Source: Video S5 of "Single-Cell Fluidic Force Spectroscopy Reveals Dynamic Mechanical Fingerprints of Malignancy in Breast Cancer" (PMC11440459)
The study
The authors use MDA-MB-231 human breast cancer cells with normal (WT), lowered (shCx43) or raised (Cx43D) levels of the gap junction protein connexin 43. They measure how strongly cells adhere, and other mechanical properties, for cells standing alone and cells in a cluster.

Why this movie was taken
It shows one adhesion measurement on an shCx43 cell in a cluster, meaning a cell touching at least two neighbours. shCx43 cells carry a short hairpin RNA against connexin 43. The view is bright-field, a single panel, with no fluorescent marker shown. The instrument is a FluidFM, whose hollow rectangular cantilever (8 µm opening) is the dark vertical bar. By the protocol, it is lowered onto a chosen cell, held for 5 s with suction, then retracted. Cells were seeded about 24 h earlier on plastic and kept at 37 °C. No clock or scale bar is visible; frame interval is not stated.

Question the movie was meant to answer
How do the targeted cell and its neighbours behave when the cantilever pulls on it?

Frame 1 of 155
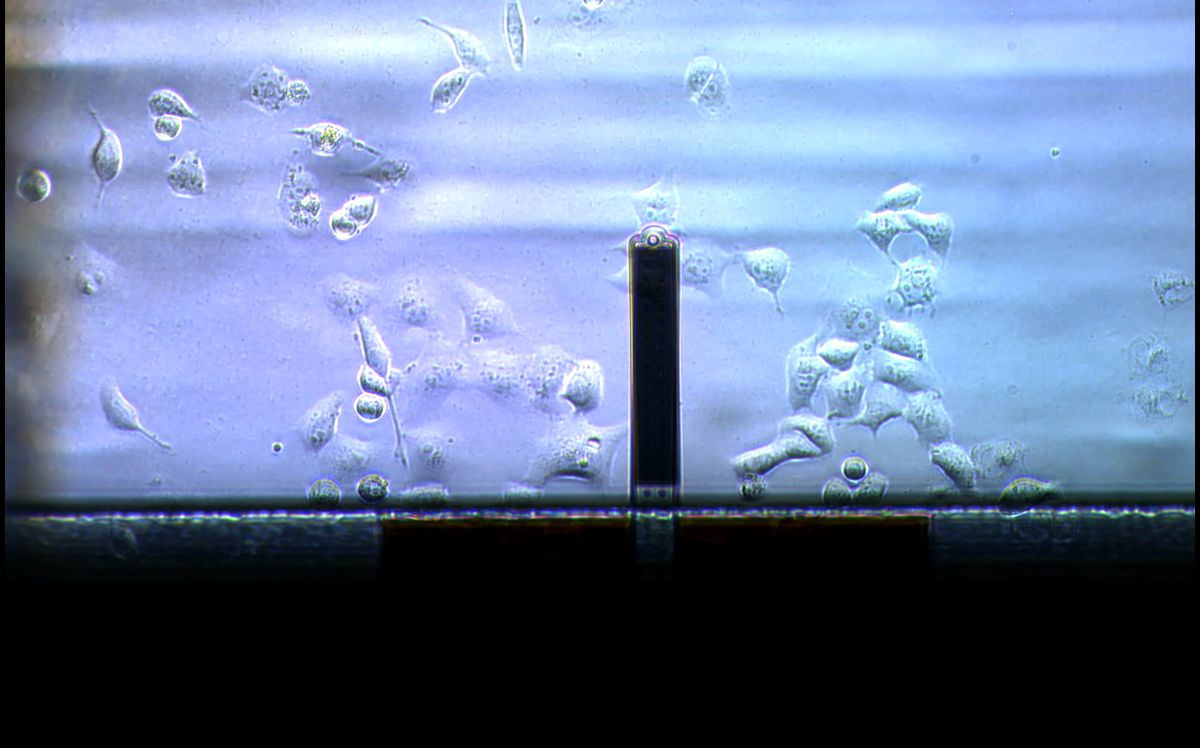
These shCx43 cells are MDA-MB-231 cells, a mesenchymal-like breast cancer line, held to the plastic by integrin adhesions linked to a contractile actin cortex. Where cells touch, cadherin-type contacts and gap junctions can also couple them. Connexin 43 forms those channels and, in other work, its tail binds the junctional scaffold ZO-1 and influences the cytoskeleton, so lowering it could change cell-cell grip, cell-substrate grip or both. Pulling one clustered cell upward loads both kinds of bond at once, and the neighbours' response should show whether force passes sideways through the contacts.

A day after seeding, the population is attached but uneven. Some cells are flat and thinly spread with granular centres, others are spindle-shaped with long trailing processes, and a few are round and refractile, either dividing or poorly attached. Many touch in loose chains and patches with gaps between them, as expected for a line with weak epithelial junctions.

The cantilever's tip lies over a small group: a spread cell borders its end, another lies beside it, and thin pointed edges emerge from beneath its opposite side. The target is probably mostly hidden there. No neighbour looks visibly stretched or lifted, but a single frame cannot show whether suction has begun.

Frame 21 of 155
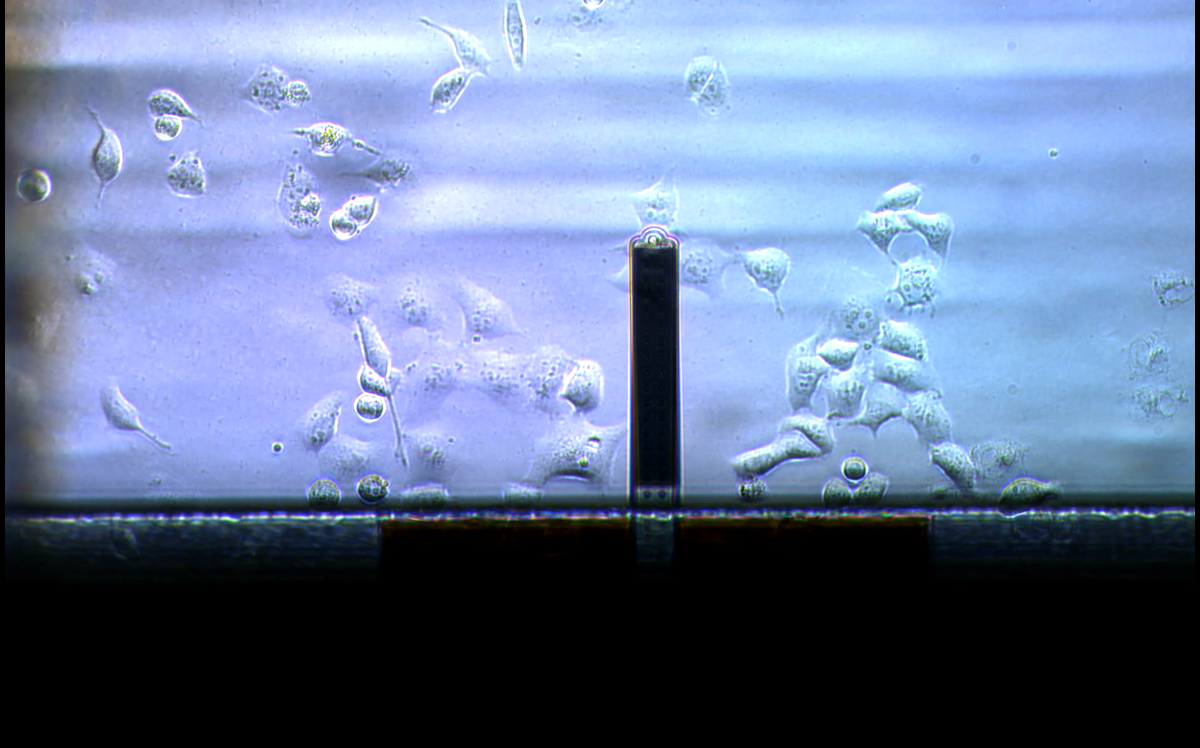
The neighbours in this shCx43 group are still mechanically quiet: neither the cell beyond the tip nor the one beside it changes outline or position, and the thin edges on the opposite side stay anchored. Their integrin adhesions and cortical tension therefore look balanced, with no visible sideways pull through the cell-cell contacts. Cells elsewhere also keep their shapes, as expected if this interval is short compared with crawling or spreading.

The local change is at the cantilever's opening. Its pattern drifts from the first frames and changes fastest from about frame 17, when the dark ring opens and its centre brightens. The tip is probably already on the target, because a dark ring with a bright centre is how the opening looks while a cell is held in the companion WT and Cx43D cluster movies. The tip's outline changes here in the direction it takes there when the cantilever is raised, so this is more likely the start of an upward load than an approach. If so, the target's membrane and cortex are being pulled against the aperture, but the cell is hidden, and neither its deformation nor a suction seal can be seen.

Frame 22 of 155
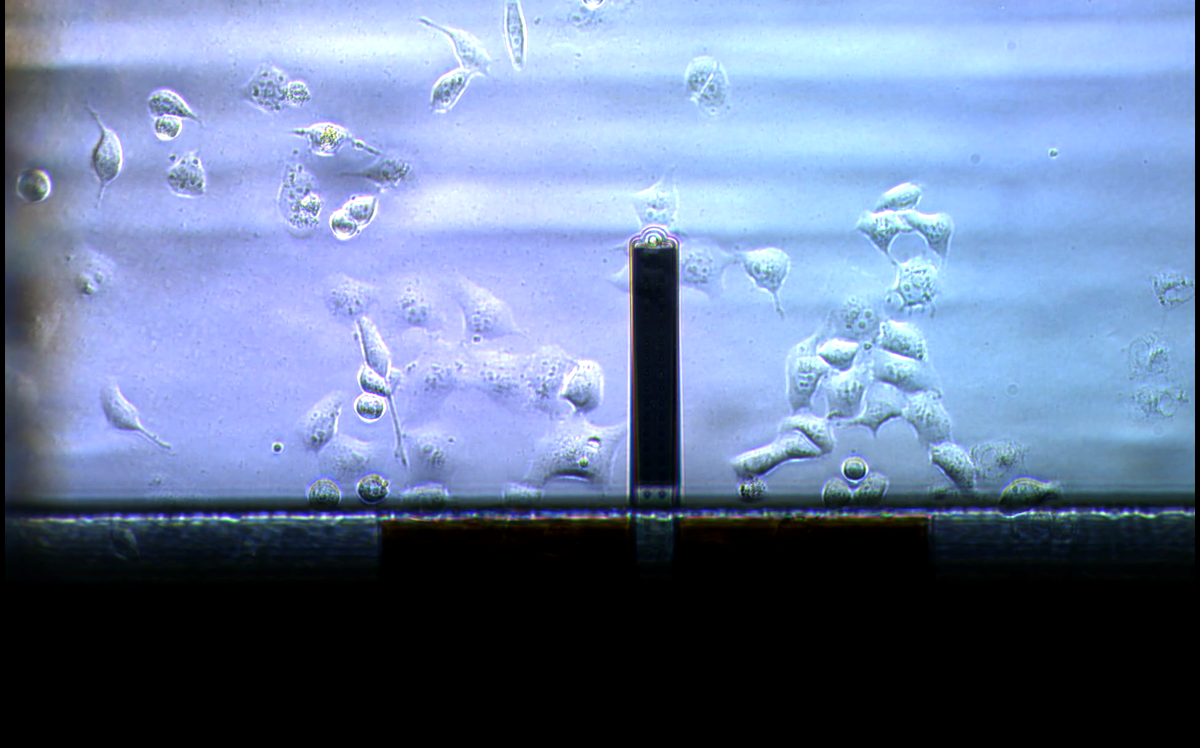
The shCx43 group does not visibly change over this single frame step. The cell beyond the tip, the granular cell beside it and the thin edges on the opposite side keep their outlines, and the thin bridge from the granular cell to its pear-shaped neighbour is neither tauter nor slacker. The adhesions and cell-cell contacts that can be seen are therefore holding, with no sign of sideways strain.

The altered pattern at the cantilever's opening persists and goes on changing slowly, so it was not a one-frame flicker. This fits a tip already on the target and beginning to load it. The load is probably still local, taken up by the cortex and cytoplasm at the opening. The hidden target could be deforming unseen, and one frame is too short to tell a hold from a slow pull, so the stillness says nothing yet about how strongly these connexin 43-depleted cells are coupled.

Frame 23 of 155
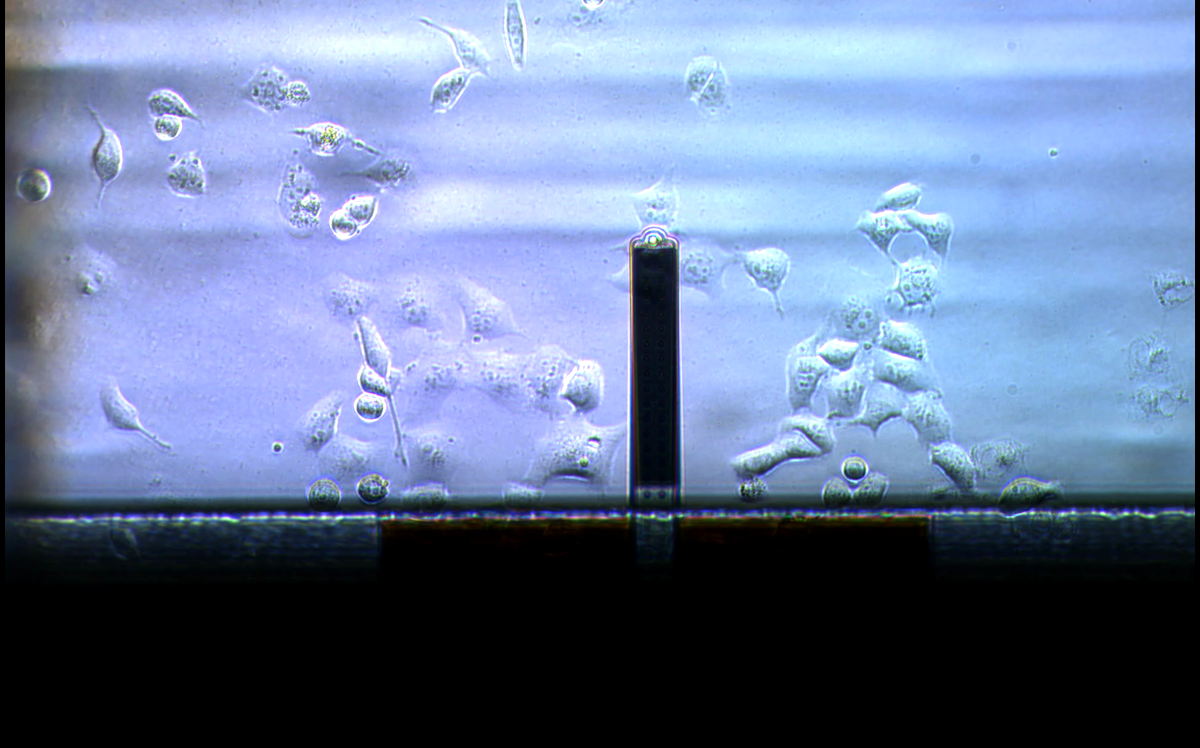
The shCx43 cells do not visibly respond over this single frame step. The cell beyond the tip, the granular cell beside it with its thin link to the pear-shaped neighbour, and the edges on the opposite side all keep their outlines. Their visible adhesions and contacts are therefore carrying no new load large enough to move them. The larger cluster farther off, which the cantilever does not touch, is equally still, down to its fine retraction-fibre-like edges. Only the shading across the field shifts there, which is uneven illumination and not cell movement.

The pattern at the cantilever's opening stays altered, with a slight brightness difference too small to count as an event. This remains compatible with early contact or hold, when any compression or suction would probably be confined to the target's membrane and cortex beneath the opening. The target is still hidden, so neither sealing nor pulling can be confirmed, and the neighbours' coupling remains untested.

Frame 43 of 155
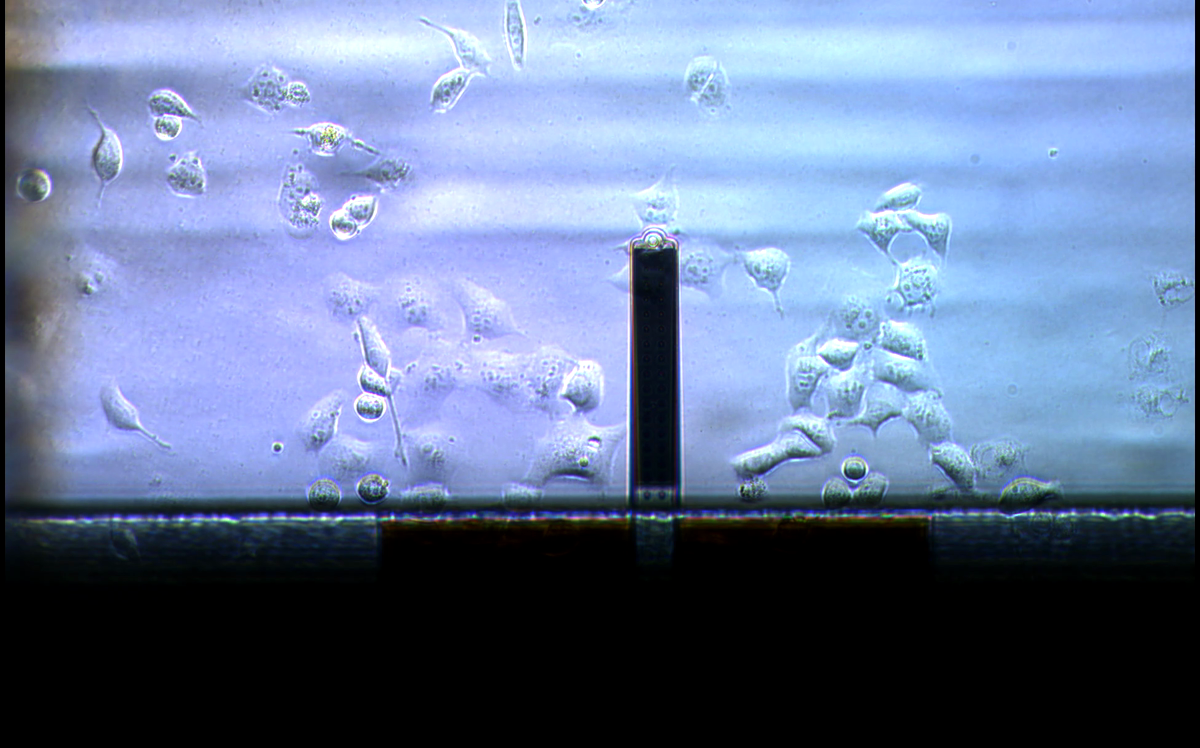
The target's own margins show the first signs of load, while its shCx43 neighbours hold their places. The upper of the two thin edges opposite, probably the target's, shortens slightly and darkens where it meets the cantilever. On the other side, a small dark nodule becomes distinct at the tip's shoulder, between the cell beyond the tip and the granular cell. Both fit a margin being gathered toward the aperture and thickening, though optics beside the tip contribute.

At the opening, the altered pattern becomes a clearer ring by about frame 33, and its centre dims a little by frame 43. The granular cell keeps its outline and its link to the pear-shaped cell, and the lower pointed edge stays anchored. The cell just beyond the tip looks slightly more distinct near its base, but its flanks have not moved, so no sideways displacement through a contact is established. The target is not visibly detached, and neighbour coupling remains unresolved.

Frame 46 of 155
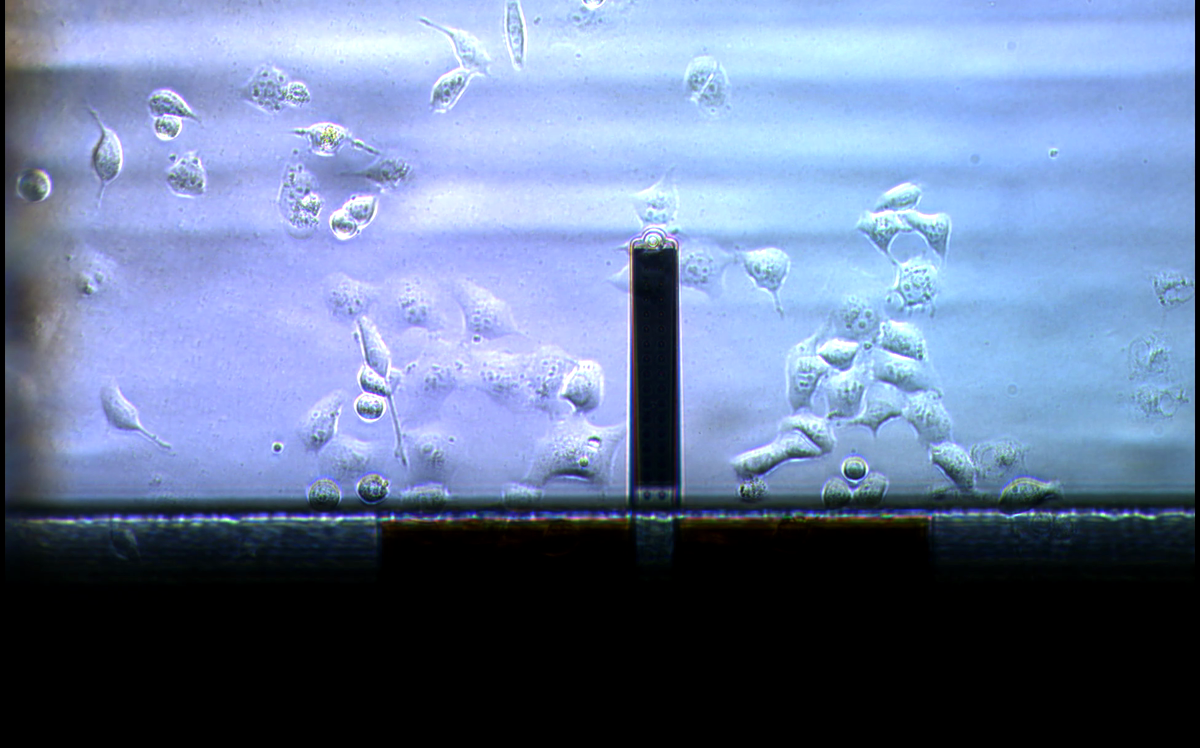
The shCx43 neighbours stay in mechanical balance over these three frame steps, but the target's upper thin edge may be starting to give way. The dark base of that edge, where it disappears under the cantilever, becomes slightly thinner by frame 46, as if a peripheral adhesion were beginning to unload. The lower pointed edge, the granular cell and its link to the pear-shaped neighbour all keep their outlines.

The cell just beyond the tip has not moved, and its sharper base does not clearly develop further, so strain through that contact is not yet shown. The ring at the cantilever's opening persists, compatible with suction load carried mainly by the target's membrane and cortex.

Distant cells, including an isolated spindle-shaped one with a thin trailing process, are still; only the uneven illumination shifts around them. The change is therefore confined to the target's margin so far, and the neighbours' coupling remains untested.

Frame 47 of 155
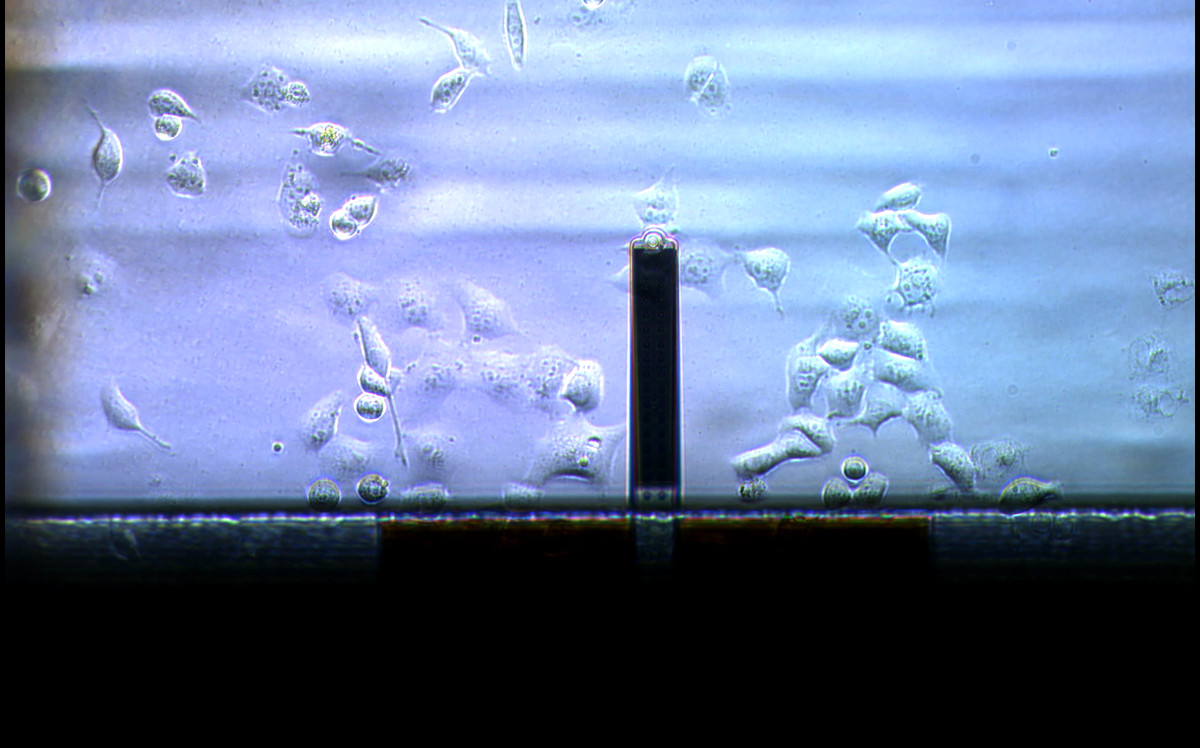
The target's upper thin edge gives way a little more over this single frame step, while its shCx43 neighbours hold. The edge is visibly slimmer where it meets the cantilever, as expected if its adhesion to the plastic is unloading and the margin is being drawn under the tip. Some of the apparent suddenness comes from the recording, which refreshes the whole picture at this frame, so the trend matters more than the step.

The cell just beyond the tip stays spread and pointed, the granular cell keeps its link to the pear-shaped neighbour, and the lower pointed edge stays anchored. The isolated spindle-shaped cell also keeps its body and thin trailing process. The ring at the opening persists without a clear change. The target is therefore probably under load and beginning to lose its grip, before any neighbour is visibly displaced.

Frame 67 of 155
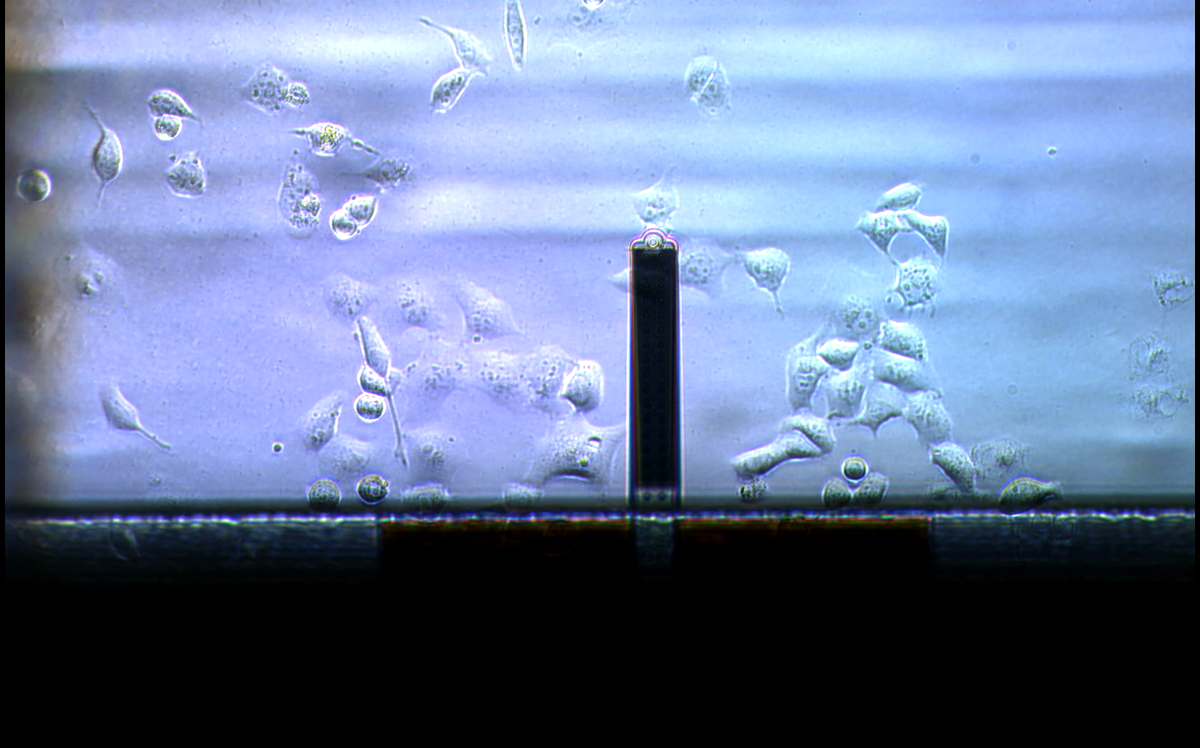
The target is now probably coming away from the plastic, and its contact with one shCx43 neighbour is being strained and opened. The target's upper thin edge shortens quickly, losing most of its length by about frame 56, and is almost gone by frame 67. The dark nodule at the tip's other shoulder is drawn toward the tip over the same frames. Both fit peripheral adhesions releasing as the target's margin is pulled in.

The cell just beyond the tip responds at the same time. From about frame 50 its flank on the granular cell's side pulls inward, its base narrows, and thin strands appear between that base and the tip. They are probably stretched contacts or retraction fibres left as the two cell margins separate, so force has probably crossed this contact.

The response is uneven. The granular cell keeps its link to the pear-shaped neighbour and the lower pointed edge stays anchored, while the isolated spindle-shaped cell is unchanged. The target's body is still hidden, so the moment its last adhesions rupture cannot be read.

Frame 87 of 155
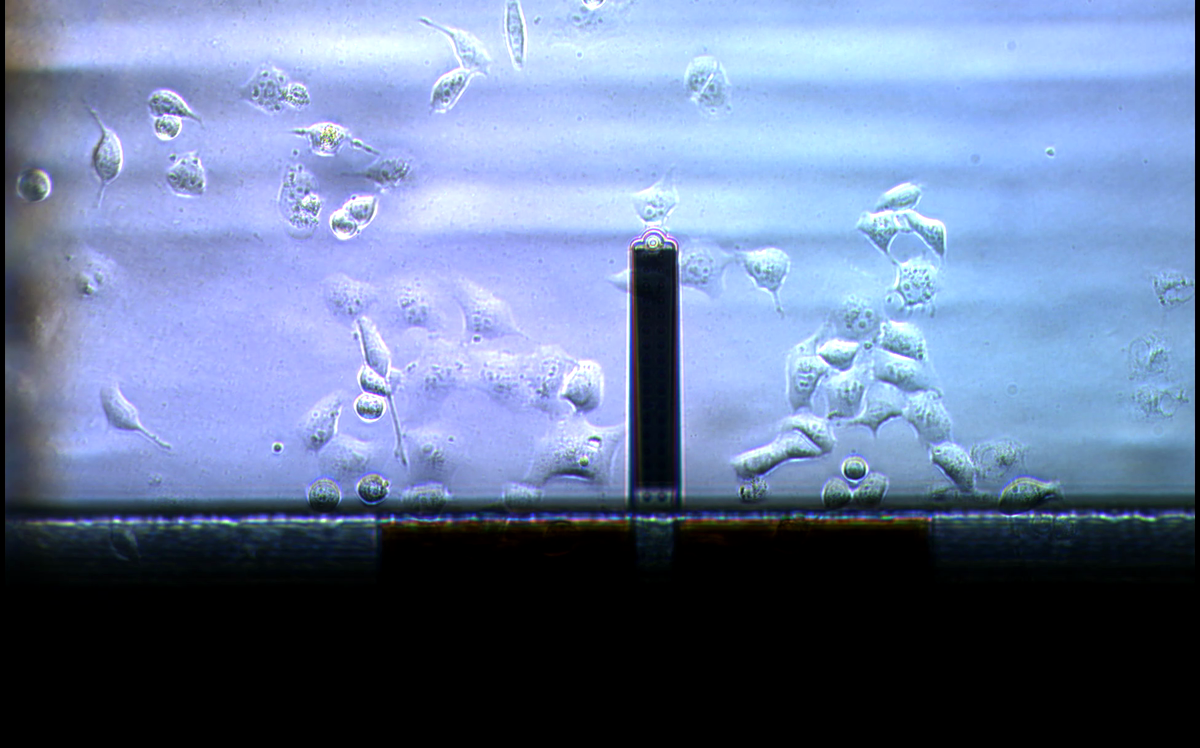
The contact between the target and the cell just beyond the tip keeps failing. That neighbour's flank on the granular cell's side draws further in, its base gains a bright, thicker-looking border, and the strands to the tip thin until few are left by frame 87. This fits cortical tension rounding up a margin that has lost its partner, with the last tethers or retraction fibres letting go one by one. Its far pointed corners do not slip, so its remaining substrate adhesions hold.

No trace of the target's upper thin edge is left by frame 87. The lower pointed edge, the granular cell and its link to the pear-shaped neighbour stay put, so the response remains limited to one neighbour. Round cells and the long-tailed spindle cell far away are unchanged, but in the small ring of cells beyond the pear-shaped one, a cell that the cantilever does not touch starts to narrow. Some shape change here is therefore spontaneous, although the strands leading to the tip favour loss of the contact as the cause beside it. The target is still not visible at the opening.

